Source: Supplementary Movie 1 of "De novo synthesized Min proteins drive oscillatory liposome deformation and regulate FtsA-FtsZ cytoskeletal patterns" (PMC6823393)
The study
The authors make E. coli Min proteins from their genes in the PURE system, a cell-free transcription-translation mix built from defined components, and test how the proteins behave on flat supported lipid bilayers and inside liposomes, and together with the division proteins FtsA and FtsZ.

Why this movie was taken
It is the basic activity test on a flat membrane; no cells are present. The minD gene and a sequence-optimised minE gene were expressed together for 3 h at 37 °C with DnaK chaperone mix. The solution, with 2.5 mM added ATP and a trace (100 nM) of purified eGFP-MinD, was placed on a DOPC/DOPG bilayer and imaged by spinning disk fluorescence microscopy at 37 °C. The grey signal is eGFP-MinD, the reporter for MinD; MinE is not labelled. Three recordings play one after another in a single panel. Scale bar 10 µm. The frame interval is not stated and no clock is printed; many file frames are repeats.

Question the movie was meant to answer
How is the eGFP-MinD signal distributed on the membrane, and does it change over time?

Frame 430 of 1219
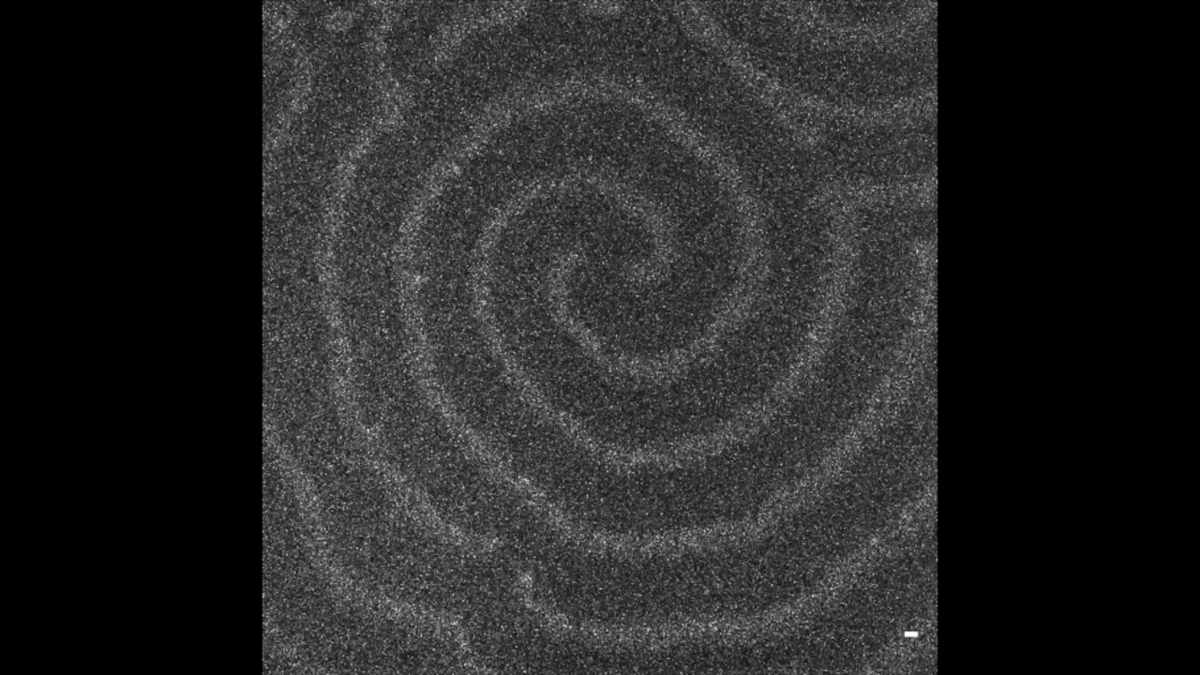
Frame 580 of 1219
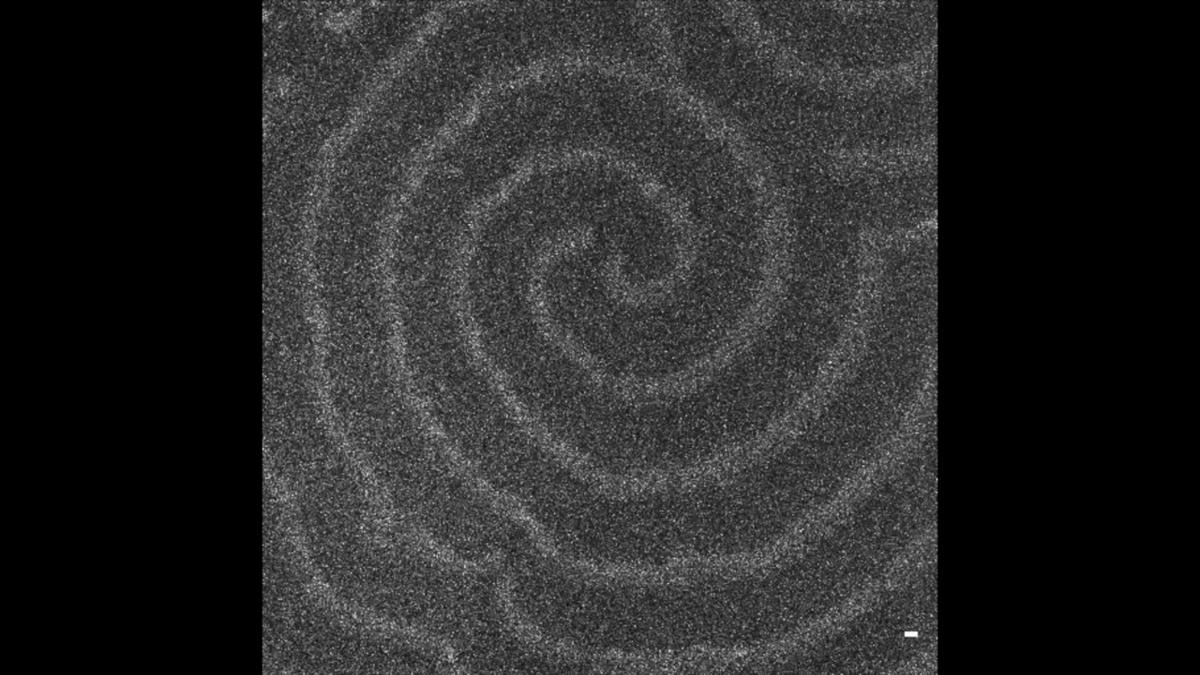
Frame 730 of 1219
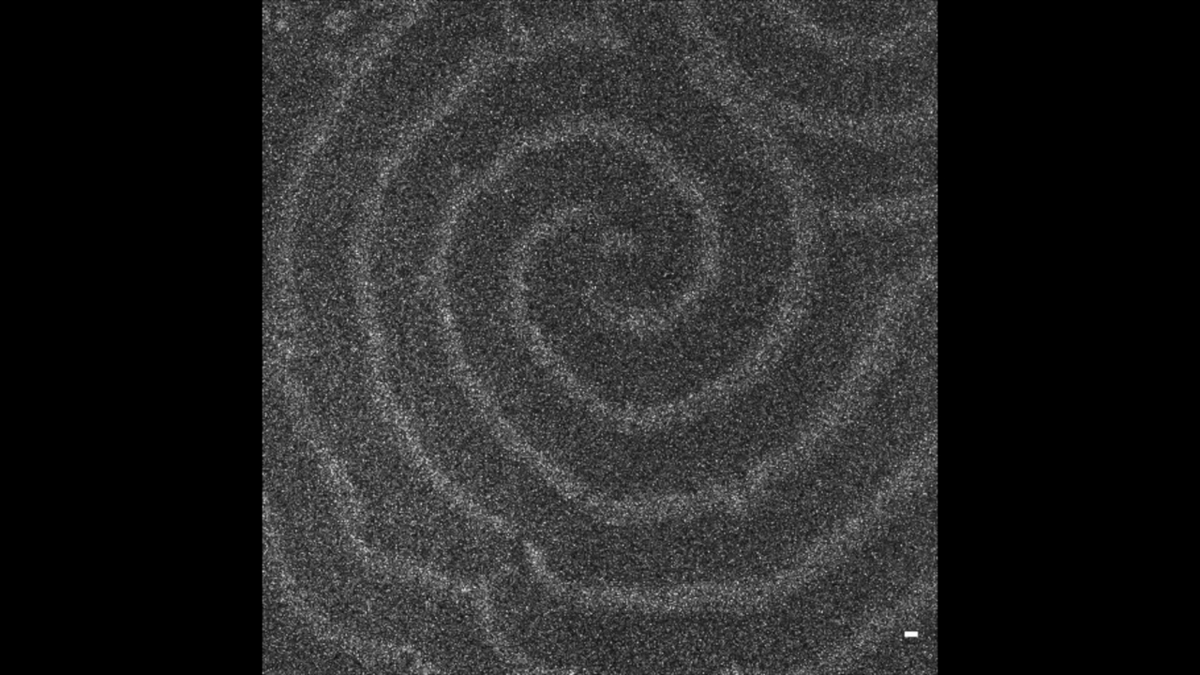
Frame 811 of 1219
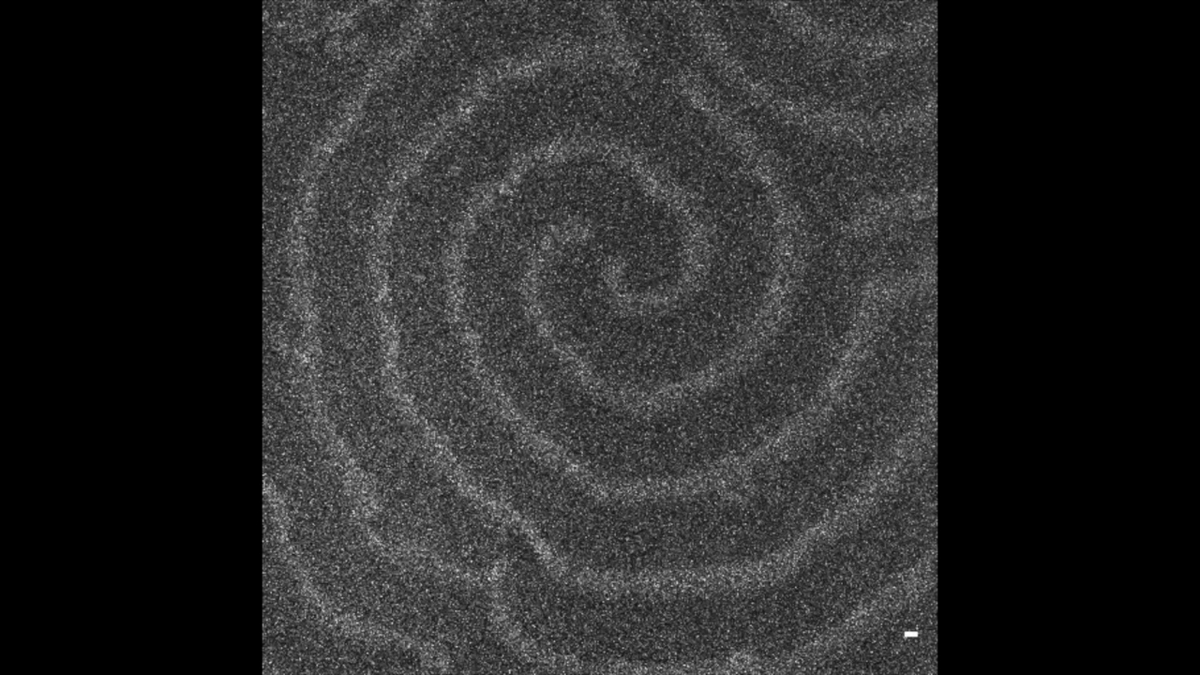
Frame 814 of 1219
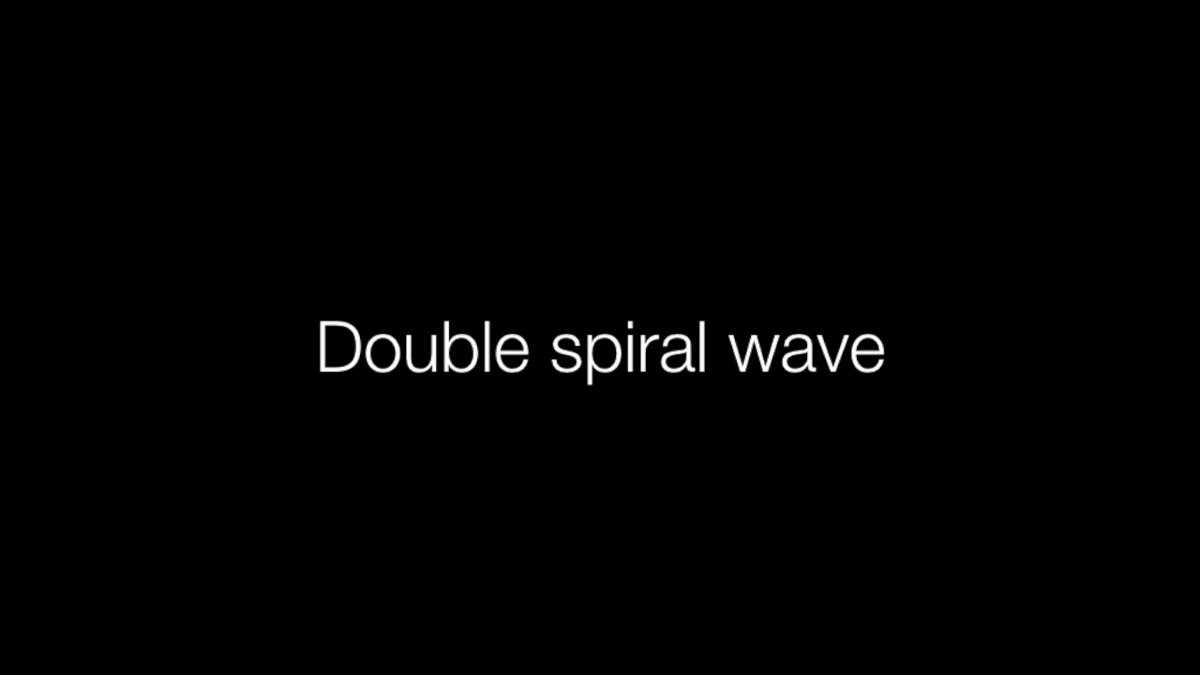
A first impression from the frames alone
Two MinD arms swap tips at every half turn, so tip and arm are not a lasting unit. Seen: in the second recording a hooked tip is cut off as a small MinD patch (clear at 637, 730 and 773) and then joins the other arm's end. In the third, the ends join into a full S at 880, and the S is cut again by 901 nearer the lower arm. Both tip sites keep turning the same way throughout. Inference: MinE clears the older hook while MinD loads the gap, so each rotation centre is handed from arm to arm. The two forms (detached patch or full bridge) may reflect tip distance relative to band width. The exchange is not in the background, and I do not know of a description for Min waves.

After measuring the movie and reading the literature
Two-armed Min spirals swap arm tips every cycle
In two recordings of two-armed spiral waves of the bacterial protein MinD, the two rotation centres stay apart, and at one tracked centre in each recording the tip changed arms in all 13 cycles followed (8 and 5), which is expected when two same-sense centres share one pattern.

MinD waves on a flat membrane can wind into spirals. In two recordings of this movie, two arms meet at the centre, and the first reader saw them trade tips. They do, in both.

After removing repeated frames, each recording has 80 distinct images. Phase maps show two rotation centres of the same sense, 36 px apart in recording 2 and 61-80 px in recording 3. In recording 2 they stay nearly fixed; in recording 3 the upper one wanders about 60 px. The outer arms need 9.4 images for half a turn in recording 2, matching the 9.3-image core period. Tracing which arm a tip joins gives switches in 8 of 8 cycles at its eastern site; the western site shows the opposite series with three stray reversals. In recording 3 the tracked site switches at 5 of 5 bridges, with some stray labels. The one single-armed core tested keeps its arm in 78 of 80 images.

The form differs. In recording 2 one arm's hook is pinched off as a patch and taken up by the other arm, in 5 of 5 handovers inspected singly and in the cycle average. In that average the patch stays at 0.71 of arm brightness or more, but the other site dims to 0.52, and single images are too noisy to exclude fading. In recording 3 the arms fuse into an S, later a Y, then part elsewhere.

Why? Each tip circles its own centre once per period, but the outer pattern turns only half way, so a tip tied for good to one arm would wind up. Geometry therefore calls for one exchange per period. The measured phase map at uniform brightness reproduces the exchange, but comes from the same data; an independent prediction and a Min simulation were not run. The generic models did not settle it. MinE is unlabelled, so the reader's mechanism is untested. Spacing as cause of the form fits the ranking (0.42 against 0.56-0.75 wavelength) but rests on one pair each, and uniform brightness gives a bridge in recording 2 too, so a dim seam at one core also matters. That dimness is not at the midpoint.

The passages read and Fig. 2b show rotating spirals without comment on exchange. Same-sense tip pairs are known in other media. I found no Min description in open papers. Scale bars disagree, so distances are in pixels or wavelengths. It is a new case of a known kind.

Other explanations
1. The patch fades and new tips form independently on both arms (about 0.1). Against: in the folded loop site 2 stays at 0.71 or more and the patch is taken up by the other arm. For: site 1 dims to 0.52, so only one of the two handovers carries a visible patch, and single images cannot exclude fading.
2. Rigid rotation of one two-armed spiral, tips keeping their arms (below 0.03). Against: the sites stay put while outer arms turn; 8 of 8 and 5 of 5 handovers switch.
3. Noise, repeated frames or thresholding (below 0.03). Against: repeats removed, cycle folding, single-core control. For: stray single-image reversals at site 1.
4. MinE clears the hook while MinD loads the gap. Not excluded and compatible with geometry; MinE is unlabelled, so untested.
5. A membrane defect pins or cuts the arm (about 0.15 as a modifier in recording 2). For: fixed sites and elongated seam. Against as a general cause: the upper core of recording 3 wanders about 60 px and still exchanges.

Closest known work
Nearest opened: PMC3732196 (passages), multi-armed spirals in a neuron network model; same-direction tips less than a wavelength apart form multi-armed spirals in other media. Same: paired same-sense tips. Left as new: the counted once-per-period arm exchange in a MinD pattern and its patch and bridge forms.
PMC11584638 (opened, passages): recombination of wave heads and tails at phase defects in heart cells and models. Same: reconnection at low-signal seams. Differs: no two-armed Min pair.
PMC5217063 (opened, passages): Min spirals in chambers; flat-membrane travelling waves where bands of counter-rotating spirals collide. Same: Min spirals. Differs: no same-sense pair or exchange in the passages read.
PMC8155659, PMC5473585, PMC9883515, PMC3854456: Min patterns, search openings only.
From memory, not opened: Vasiev and colleagues 1997, Bursac and colleagues 2004 on multi-armed spirals; they may already describe tip exchange.

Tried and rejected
Barkley excitable model died out (blank): no evidence either way. Ginzburg-Landau run kept two same-sign centres and bridged, but spirals had not matured, so its d/wavelength values are not comparable and no clear patch appeared. Low amplitude at the straight midpoint as cause of the patch: rejected, 1.0 of far value in recording 2. Single-image brightness at the core: does not separate persistence from noise.

